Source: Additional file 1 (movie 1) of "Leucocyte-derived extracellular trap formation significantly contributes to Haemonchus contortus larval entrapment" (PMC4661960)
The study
The authors culture infective third-stage larvae (L3) of the sheep stomach nematode Haemonchus contortus with white blood cells, and ask how the cells respond. The main cells are bovine polymorphonuclear neutrophils (PMN) isolated from cow blood. PMN can release extracellular traps, which are structures of DNA and granule proteins outside the cell.

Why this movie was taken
It gives a live view of a larva together with PMN, alongside fixed samples examined by electron and fluorescence microscopy. It is a single-panel greyscale transmitted-light view, probably from an inverted phase-contrast microscope, with no fluorescent markers. The long worm-shaped body is the larva; the many small round objects are taken to be PMN. The larva is probably ensheathed and untreated, and the culture probably at 37 °C as in the related assays, but neither is stated for this movie. Frame interval, time since mixing and scale are not given.

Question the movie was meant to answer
How does the larva move in the presence of PMN, and what contact, if any, does it have with the cells and material around it?

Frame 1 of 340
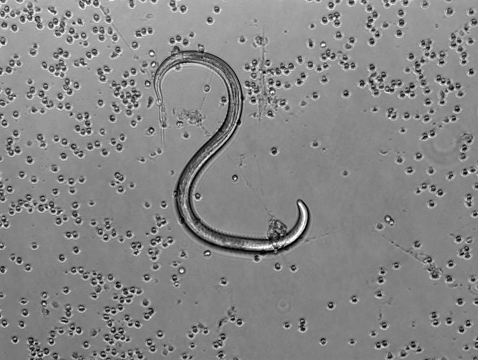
The larva is a parasite far too large for any one neutrophil to engulf, so the PMN can act on it only from outside, by adhering, releasing granule contents or casting extracellular traps of DNA and granule proteins. Like other nematodes, it has only longitudinal body-wall muscle, which works against a pressurised body cavity and an elastic cuticle; alternating dorsal and ventral contraction bends it into waves. The experiment asks whether that swimming persists among the cells, and whether anything tethers it.

The larva is now held in a deep S, smooth and turgid, which fits an intact, muscularly competent animal, though one frame cannot show movement. Its blunt head lies beside a granular clump, while its tail tapers to a point from which a fine, empty-looking filament continues. That supports an ensheathed L3, still wearing its retained second-stage cuticle, so the PMN probably meet sheath rather than the larva's own surface.

Most PMN are round and scattered over the substrate, with only a few touching the body. Thin strands run from the clump near the head toward mid-body, and more material lies by the tail filament. These are probably extracellular traps mixed with cells, but without a DNA stain, debris or aggregated dead cells remain possible.

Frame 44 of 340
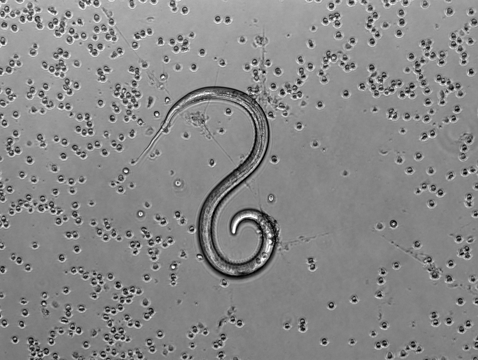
The larva is alive and bending vigorously, but it goes nowhere. Its bends start in the rear and run toward the head: a hook runs out at the head tip, the mid-body bend follows it forward, and a wide U from the tail then takes over until the body is an S again. This is a backing stroke. At the end the head curls into a tight hook. It needs coordinated longitudinal muscle and intact body pressure, so contact with PMN has not paralysed it.

While the U forms, the middle of the body blurs and settled PMN show sharply beneath it, so it probably lifts off the substrate and comes down again.

Through these swings, the region just behind the head stays beside the same granular clump, which barely shifts while the rest of the body pivots around it. The clump is probably anchored to the substrate and snagging the sheath; the contact seems to slide somewhat, and chance contact remains possible.

The strands stay put as mid-body moves away: they link the head clump toward the clump near the tail rather than ending on the body. Loose PMN are displaced along the swept path.

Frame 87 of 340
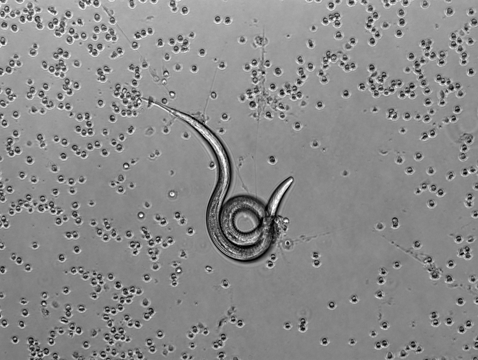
The larva winds its front into a tight coil and then drives its head out across its own body. Muscle on one side probably stays shortened along the front half while the head circles inside the coil, crosses the outer turn and straightens outside it. The tail, after reaching out to a PMN cluster, is drawn partly back. In *C. elegans*, backing often ends in such a deep head-led turn, the omega turn, from which forward movement restarts (PMC6062986); a similar turn is plausible here, though the animal remains in the same place.

The granular clump moves only about one body width in the dish while the coil turns around it: it lies first on the outer flank, then inside the coil, then over the outer turn. The strands beside it barely move. The region behind the head passes around a nearly fixed clump, which fits material that adheres to the sheath and is also held from outside. Trap material carrying PMN fits, but sticky debris does too. Most PMN stay scattered, and the cluster touched by the tail does not hold it.

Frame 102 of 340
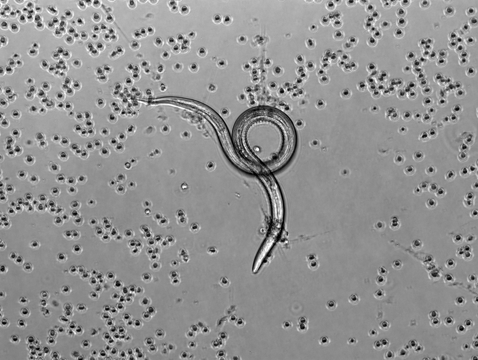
The larva unwinds its double coil into one wide loop, which shifts tailward along the body as the front straightens. The bend probably passes toward the tail as shortened muscle on the inner side relaxes segment by segment, the direction of a forward stroke. The coil blurs midway, which fits the body lifting to cross over itself. The animal still gains no ground.

The head swings through more than a right angle, yet the granular clump stays almost still in the dish and at much the same distance behind the head tip. The clump probably sticks to the sheath and is held, with some give, by the strand running away from it, acting as a hinge. A trap could do this, but so could sticky debris.

One bright, round cell travels inside the loop, pushed or carried by fluid. The tail tip ends among its PMN cluster, which stays put, so adhesion there is unproven.

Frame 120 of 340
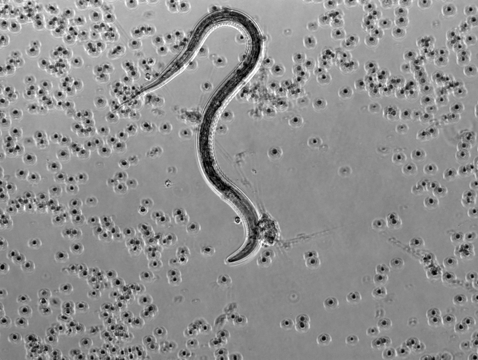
The larva unfolds its loop into an open S, probably as the shortened inner-side muscle relaxes while the opposite side contracts further forward. The loop first shifts away from the head and narrows, then its crossing comes apart, leaving a hairpin in the rear half. Fine ridges line the concave side of both bends, consistent with cuticle or loose sheath bunching over shortened muscle.

The head swings one way, then back, but the granular clump stays almost fixed, about as far behind the head tip as before. This supports the hinge: the clump probably adheres to the sheath and is restrained from outside. As the body moves aside, fine straight threads show, fanning from the clump toward material near mid-body. The focal plane has moved off the settled PMN, so some of these threads may have been there unseen rather than newly drawn out. Trap fibres are plausible, but without a DNA stain other sticky strands remain possible.

The tail leaves its PMN cluster, sweeps out and returns, so any adhesion there is too weak to hold it. The moving loop also crowds PMN into a loose group, where most stay behind.

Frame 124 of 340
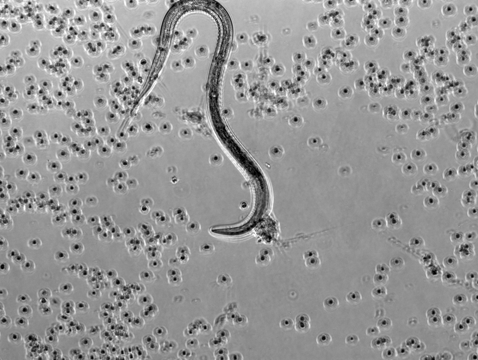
The larva passes its bending wave toward the tail again. The front curls more tightly, probably as muscle on its inner side shortens, while the opposite bend at mid-body flattens and shifts rearward and the rear hairpin is pushed farther from the head. The fine ridges fade from the flattening mid-body bend and now line the inside of the front bend, on the other flank. This strengthens the idea that they are cuticle or sheath wrinkling wherever the body shortens.

The head swings up, but the granular clump and its outward strand hardly move, so the hinge still holds. The clump now sits on the outer side of the front bend.

As mid-body sweeps sideways, a PMN emerges from beneath it and stays put, suggesting that the larva passes over some settled cells. A round cell inside the front bend moves along with the body, either pushed, carried by fluid or lightly attached. The tail slides through its PMN cluster without dragging most of it, again suggesting weak adhesion there.

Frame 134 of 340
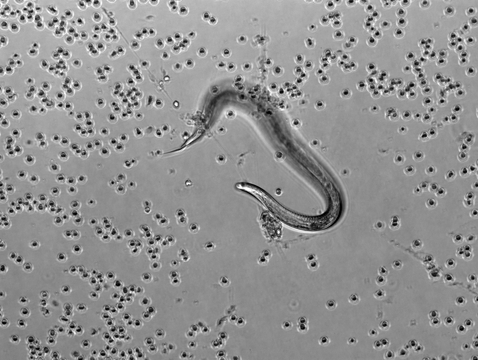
The larva carries its bending wave farther back. Shortened muscle on the inner side of the front bend probably relaxes nearest the head as segments behind take over, so this bend moves down the body and the hairpin slides toward the tail. The rear half blurs while the head and tail tip stay sharp. The focus also returns to the settled PMN in this interval, which exaggerates the change, but by the end sharp PMN show in place through a body blurred only in its rear half. That part has therefore probably lifted above the cells, and a larva can pass over PMN without dislodging them.

The head swings up, yet the granular clump barely moves and keeps its distance behind the head tip, so the hinge holds. The round cell inside the front bend first shifts with the body, then stops as the body pulls away; pushing or fluid flow now fits better than attachment.

The tail leaves its PMN cluster and crosses the granular material near mid-body. Behind it, a long fine thread comes into view, with bright cells near its end. The tail may have drawn it out or lifted it, but whether it is trap DNA is unproven.

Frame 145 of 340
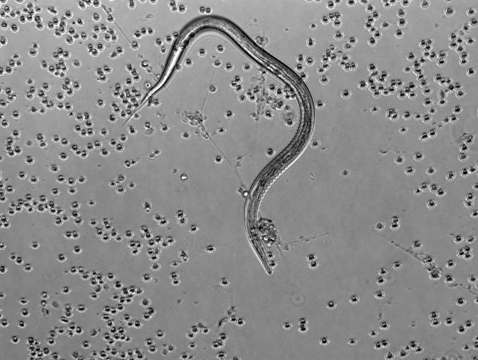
The larva starts a new bend at the head while the previous front bend passes to mid-body, the alternation expected when contraction switches between dorsal and ventral muscle. After a fairly slow start, the head swings quickly through more than a right angle to point the other way. Ridges now line the inside of both bends, on opposite flanks, again fitting sheath or cuticle wrinkling over shortened muscle.

The clump hardly moves, but the head's reversal leaves it on the inside of the new bend. The larva therefore turns about the hinge without breaking free or pulling the clump away.

The rear half returns to focus, probably settling after its lift, and sweeps across a PMN group that largely stays in place. The tail leaves the granular material behind, exposing straight strands from it, so that material appears held by something other than the larva. One strand reaches toward the front of the body, where the advancing larva has nudged the loose round cell. Trap DNA is plausible but still unproven.

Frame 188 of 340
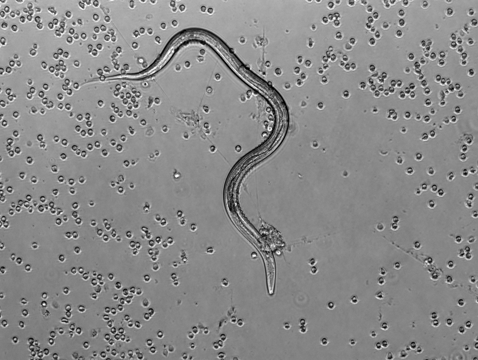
The larva throws its head to one side, then quickly reverses into a tight hook on the other and straightens, so dorsal and ventral muscle still alternate strongly. Until the hook is complete the bends behind it travel tailward or hold their place. As the hook begins to open, about six frames before the end, the bends turn round and slide toward the head. The larva has switched from a forward to a backward stroke within a few frames.

The clump ends up inside the first turn and outside the hook, yet shifts little in the dish, so the hinge survives both reversals. It now lies somewhat farther behind the head tip, suggesting that the attachment stretches or slips along the sheath. A few bright round cells sit on its edge, perhaps swept there by the head.

Mid-body crosses the PMN group and returns, leaving most cells in place. Several cells ride along its leading flank, then remain behind when it withdraws, so pushing or fluid flow fits better than firm adhesion. The tail likewise sweeps away from its cluster without dragging it. Holding thus seems local to the clump; trap DNA remains unproven.

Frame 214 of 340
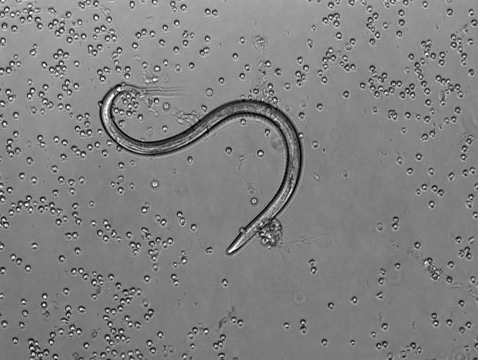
The larva keeps its bending wave running in reverse, from tail to head. The front bends shift toward the head and flatten, the rear hairpin tightens and slides forward to become the big mid-body bend, and new bends arise at the tail. In *C. elegans*, a separate class of motor neurons drives such backward waves (PMC5780044), and a similar switch is probable here, perhaps an escape attempt.

It gains little ground. The clump stays put and roughly as far behind the head tip, so the hinge also survives the reversed stroke.

As mid-body moves aside, it uncovers a granular, strand-linked patch holding PMN, then sweeps back across it without carrying it off. The fine thread beside a round cell likewise reappears after the body passes. These look like substrate-held networks that touch the sheath without gripping it; trap DNA remains unproven. The tail leaves its PMN cluster, brushes the granular material and curls back, free throughout.

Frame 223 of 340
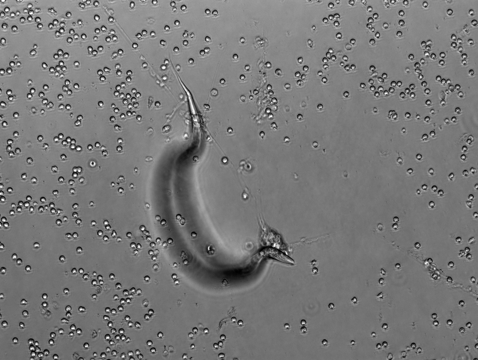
The larva keeps running its wave from tail to head. The mid-body bend flattens and slides forward into a small crook at the head, the rear bend takes over most of the body as one wide C, and a new opposite bend appears near the tail. This strengthens the reversal reading.

The C then arches away from the substrate quite suddenly. Mid-body blurs strongly and spans less distance, while the PMN below stay sharp and in place and both ends remain nearer focus. Nematodes bend in their dorsoventral plane, so the larva has probably rolled about its long axis, tipping the bend upward.

As the head swings across, the clump barely moves but is drawn into a peak, with fine threads pulled taut on the side away from the head. The hinge is therefore deformable and restrained by more than the outward strand. Stretchy trap DNA would behave this way, as would other sticky material. The tail crosses the granular patch freely.

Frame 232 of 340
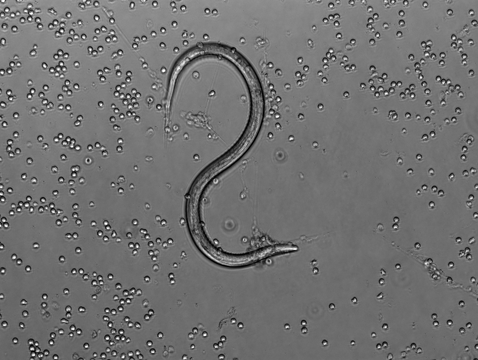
The larva keeps sending its wave from tail to head while its arched body settles back onto the substrate. The crook runs out at the head, the wide C moves into the front half, and the opposite bend near the tail grows to take over the rear half, continuing the reversal. Focus returns from both ends, last in the front bend, probably because the larva rolls back onto its side and its dorsoventral bends lie flat again.

Settling changes its contact with PMN: cells that lay beneath the raised body are now pushed along its inner edge or touch its flanks. Two round cells, one formerly beside the strand, drift away and lose focus, probably lifted by the fluid it stirs, so neither is firmly held.

As the head crosses the clump, the drawn-out peak slackens and broadens, but a straight thread still runs outward and the hinge holds. This elastic behaviour fits trap DNA without proving it. The tail again slides clear of the granular patch.

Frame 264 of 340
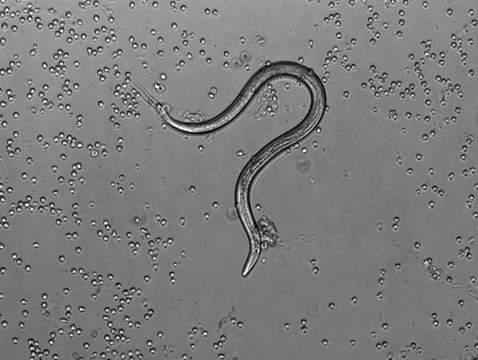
The larva keeps sending its bend from tail to head. It first curls its rear into a loop that briefly crosses the body. Meanwhile the front bend reaches the head, tightens into a hook and runs out, and the opened loop moves forward to become the mid-body bend. The reversed rhythm, probably a sustained backing effort, still carries the animal nowhere.

The head sweeps through more than a right angle, but the clump shifts only slightly and is pressed compactly against the flank, its outward threads still running away from the larva. The hinge holds against repeated pulling, which fits trap material but also other sticky debris.

The rear loop blurs while PMN beneath stay sharp and in place, so it again arches over them. The tail and its empty sheath tip sweep through the granular patch and leave it behind. One small round body, probably a PMN, briefly follows the trailing flank; pushing cannot explain that, so a few cells may adhere to the sheath, although most do not.

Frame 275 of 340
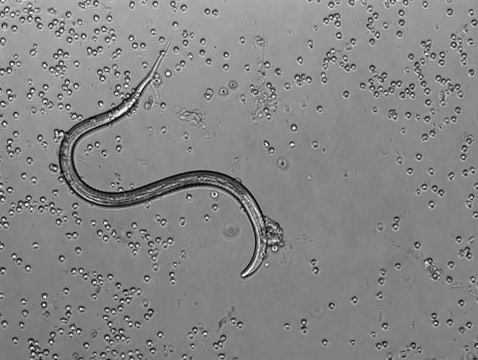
The larva continues its backing stroke, sending bends from tail to head. The bend beside the clump runs out at the head, the mid-body bend takes over the front half, and the rear bend deepens into a wide U with a slight opposite curve forming near the tail. Mid-body blurs briefly early on, probably lifting, and the widest sweep comes later. The rear half swings far to one side, but the head end does not follow: the clump shifts little and keeps a similar distance behind the head tip. The hinge probably turns backing into pivoting.

PMN now inside the U kept their places as the body crossed them, whereas cells ahead of its outer flank are pushed together and the cluster near the tail is broken up. Some of that cluster and its strands shift with the tail, so contact there may be stickier than I judged, though drag by fluid remains possible. The two-walled tail extension bends and narrows, as an empty sheath would. The granular patch and the strand-bearing material stay behind, apparently held to the substrate.

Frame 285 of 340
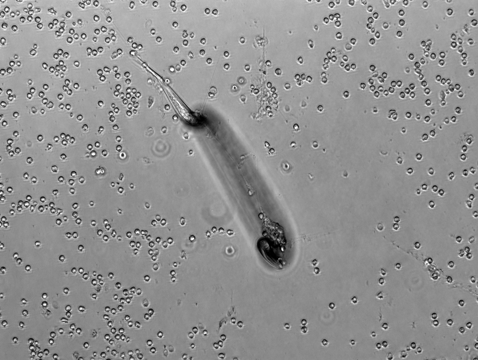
The larva keeps sending its bends from tail to head, then raises almost its whole middle off the substrate. The crook beside the clump tightens, the wide U shifts forward and the opposite bend at the tail grows. Defocus begins in the U and spreads gradually, then the body swings abruptly across into a short, straight, blurred band with its ends still near focus. This is what an upright arch looks like from above. It supports the earlier idea that the larva rolls about its long axis, turning dorsoventral bends out of the dish plane.

PMN cross beneath the lifting body and remain scattered on the substrate; most are neither removed nor firmly stuck to it. A few near the outer flank follow partway and lose focus, drawn by fluid or weak adhesion.

The clump hardly moves as the head curls steeply against it, so the hinge now seems to act as a foot of the arch, probably because the held head leaves bending nowhere to go but up. Its trap identity remains unproven.

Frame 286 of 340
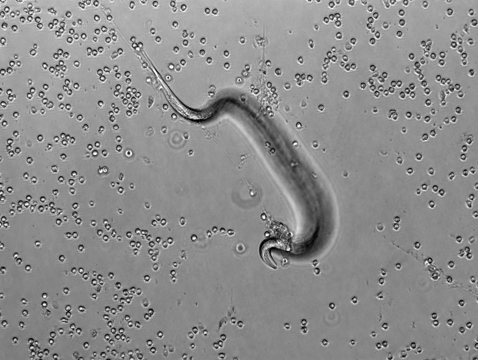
The raised larva tips sideways and begins to settle: its steep arch opens into a broad C on one side, with the rear end curving the opposite way. The middle is still blurred, while the hooked head and tail are sharp, so the ends touch down first. This supports the upright-arch reading. In so short an interval, the bend was probably laid over by a roll about the long axis, rather than remade by switching dorsal and ventral contraction.

The clump stays almost fixed against the region behind the head, so the hinge survives the fall. From it, a fine strand-and-cell line runs toward the rear of the body. It was visible beneath the arch and is now uncovered in the same place, so it appears held to the substrate; trap DNA remains unproven.

Out-of-focus cells on the side the body left drift after it, while sharp, settled PMN nearby barely move. Flow explains this without adhesion to the larva.

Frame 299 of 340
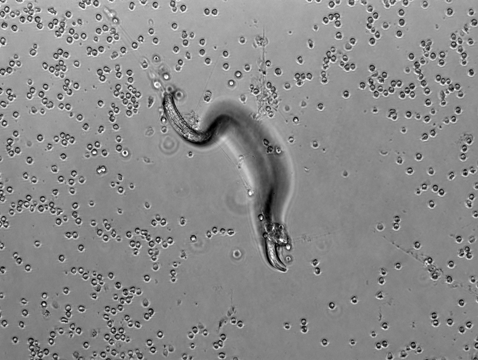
The larva settles, completes another backing stroke and rears up again, repeating the earlier cycle. Its middle first comes down into focus as an S. The front bend then runs out at the head while the rear bend deepens and spreads forward, so the wave still travels from tail to head. As the front straightens beside the clump, mid-body begins to blur, then quickly shortens into a wide, defocused arch with the head hooked beneath it. This repeat supports bending tipped upward by a roll about the long axis.

The clump keeps its place as the body sweeps over it, and a fine thread appears on its other side. The hinge therefore seems held from more than one direction, though trap DNA remains unproven.

Mid-body crosses the granular patch and several PMN, leaving them in place. The tail is drawn inward and round cells gather, out of focus, at its tip. Local stickiness or lifting flow could explain this, while a fine strand beyond the tail stays behind.

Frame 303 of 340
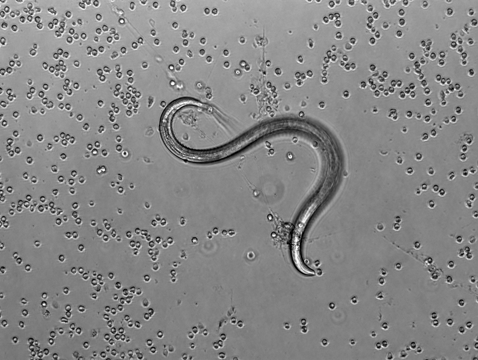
The larva lays its raised arch down again while curling its rear into a tight hook. Settling starts slowly, then the middle sweeps outward and regains focus quickly, with the front-half bend clearing last. The long body span that reappears supports an upright arch tipped flat by a roll about the long axis. The deepening tail hook probably reflects stronger inner-side muscle contraction, and fits a new backing bend, although this interval is too short to show it travel forward.

The head swings away, but the clump stays almost fixed and ends up on the opposite flank, drawn out toward the fine line that runs to a round cell. The hinge therefore still holds, and stretches; trap DNA is plausible but unproven.

The tail wraps around the granular patch without moving it, trailing its empty, two-walled sheath tip. The round cells that gathered at the tail shift only slightly and are left beside their strand, so flow or weak stickiness fits better than firm adhesion. Most PMN beneath mid-body also stay put.

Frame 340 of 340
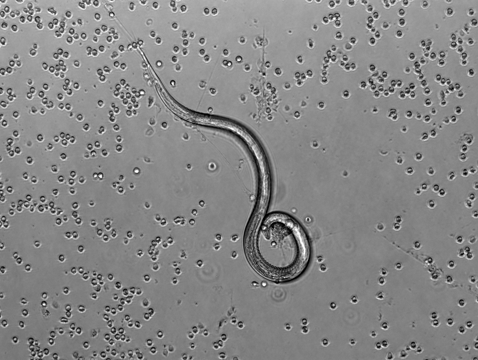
The larva completes another backing cycle, now with its body almost entirely in focus, so it stays close to the dish plane without arching. The front bend runs out at the head, the wide rear bend moves forward to replace it, and a fresh opposite bend from the tail takes over mid-body. The head then curls quickly into a closed loop around the clump, as in the coil that followed the first backing bout. It may be entering another deep turn, but the movie stops before the next stroke.

The head swaps the flank facing the clump and turns through more than a half-circle, yet the clump barely shifts. With the body swung aside, two fine threads converge on it, one from the granular patch and one from near a PMN group. A substrate-held network now explains the hinge better than a single strand; trap DNA fits, but remains unproven.

The tail slides over the patch and stretches out among PMN, mostly leaving them in place. One round cell, probably a PMN, rides on the trailing flank of the rear body across several body widths. Pushing cannot explain that, so it must adhere to the sheath. The larva ends the movie strong and flexible, restrained locally but not immobilised.

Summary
The larva bends by contracting longitudinal muscle against a pressurised body and elastic cuticle. The PMN are too small to engulf it and can act only from outside. No clock is given, so times are frame numbers. The larva bends strongly throughout but stays in one place, pivoting around a granular clump just behind its head. It begins by backing, with bends running from tail to head (1 to about 40). It then winds into a tight coil and drives its head out (44–87), and sends bends from head to tail (88 to about 180). Around 182 the waves turn round and again run from tail to head, through several cycles, until the head curls into a loop at the end (340). Parts of the body lift off the dish around 20–34, 134, 223, 238–258, 285 and 299 and settle each time, in the larger arches probably by rolling about the long axis. The clump deforms and stretches, but keeps its place within about two body widths. Threads running from it suggest a substrate-held network. Most PMN are passed over, pushed or stirred by flow. At 340 the larva is still strong, curled around the clump.

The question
The movie answers this partly. It clearly shows vigorous bending without net travel: compare frames 1, 124, 214 and 340. It also shows persistent contact behind the head, where the clump holds its place through coiling (44–87), head reversals (124–145, 188), stretching (223–232), arching (285–286) and curling (340). This is local restraint, not immobilisation. Most PMN do not adhere firmly. A few do or may: one rides on the trailing flank at 316–331, with weaker cases at 264 and 275. The tail mostly slides free. The movie cannot show that the clump is trap DNA, that PMN made it in response to the larva, or that it alone prevents travel, because there is no DNA stain or larva without PMN for comparison. A later paper, citing earlier work, says that bovine neutrophils form diffuse, aggregated and spread traps on these larvae (PMC12302446), which fits a clump with threads but does not identify this one.

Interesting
1. The larva alternates backing (1–40), a tight head coil (44–87), forward waves (88–180) and backing again (182–340), ending in another head curl. In *C. elegans*, touch-evoked backing is often followed by a deep omega turn that begins as forward movement restarts (PMC6062986), so this may be an escape sequence repeated because the tether never lets go. The wave directions are fairly sure, the cause a guess. Test: track bending in free larvae, larvae tethered by inert sticky beads, and larvae after DNase releases the clump.

2. The clump stretches, slackens and stays attached behind the head, while most of the body slides past other material. In the study's second movie a larva is also held just behind the head, by a similar clump tied by a thick strand to another clump. Both could be an elastic network gripping a sticky part of the sheath, or chance entanglement. The restraint is fairly sure, site preference unsure with two movies that may even show one animal. Test: stain DNA and histones, add DNase, and map attachment across many sheathed and exsheathed larvae.

3. Most undisturbed PMN stay round and in place, without visibly gathering on the larva. The sheath may hide attractants, or the recording may be too short. The observation is fairly sure for this movie, its meaning unsure. Test: track PMN for hours with sheathed and exsheathed larvae, with and without serum.

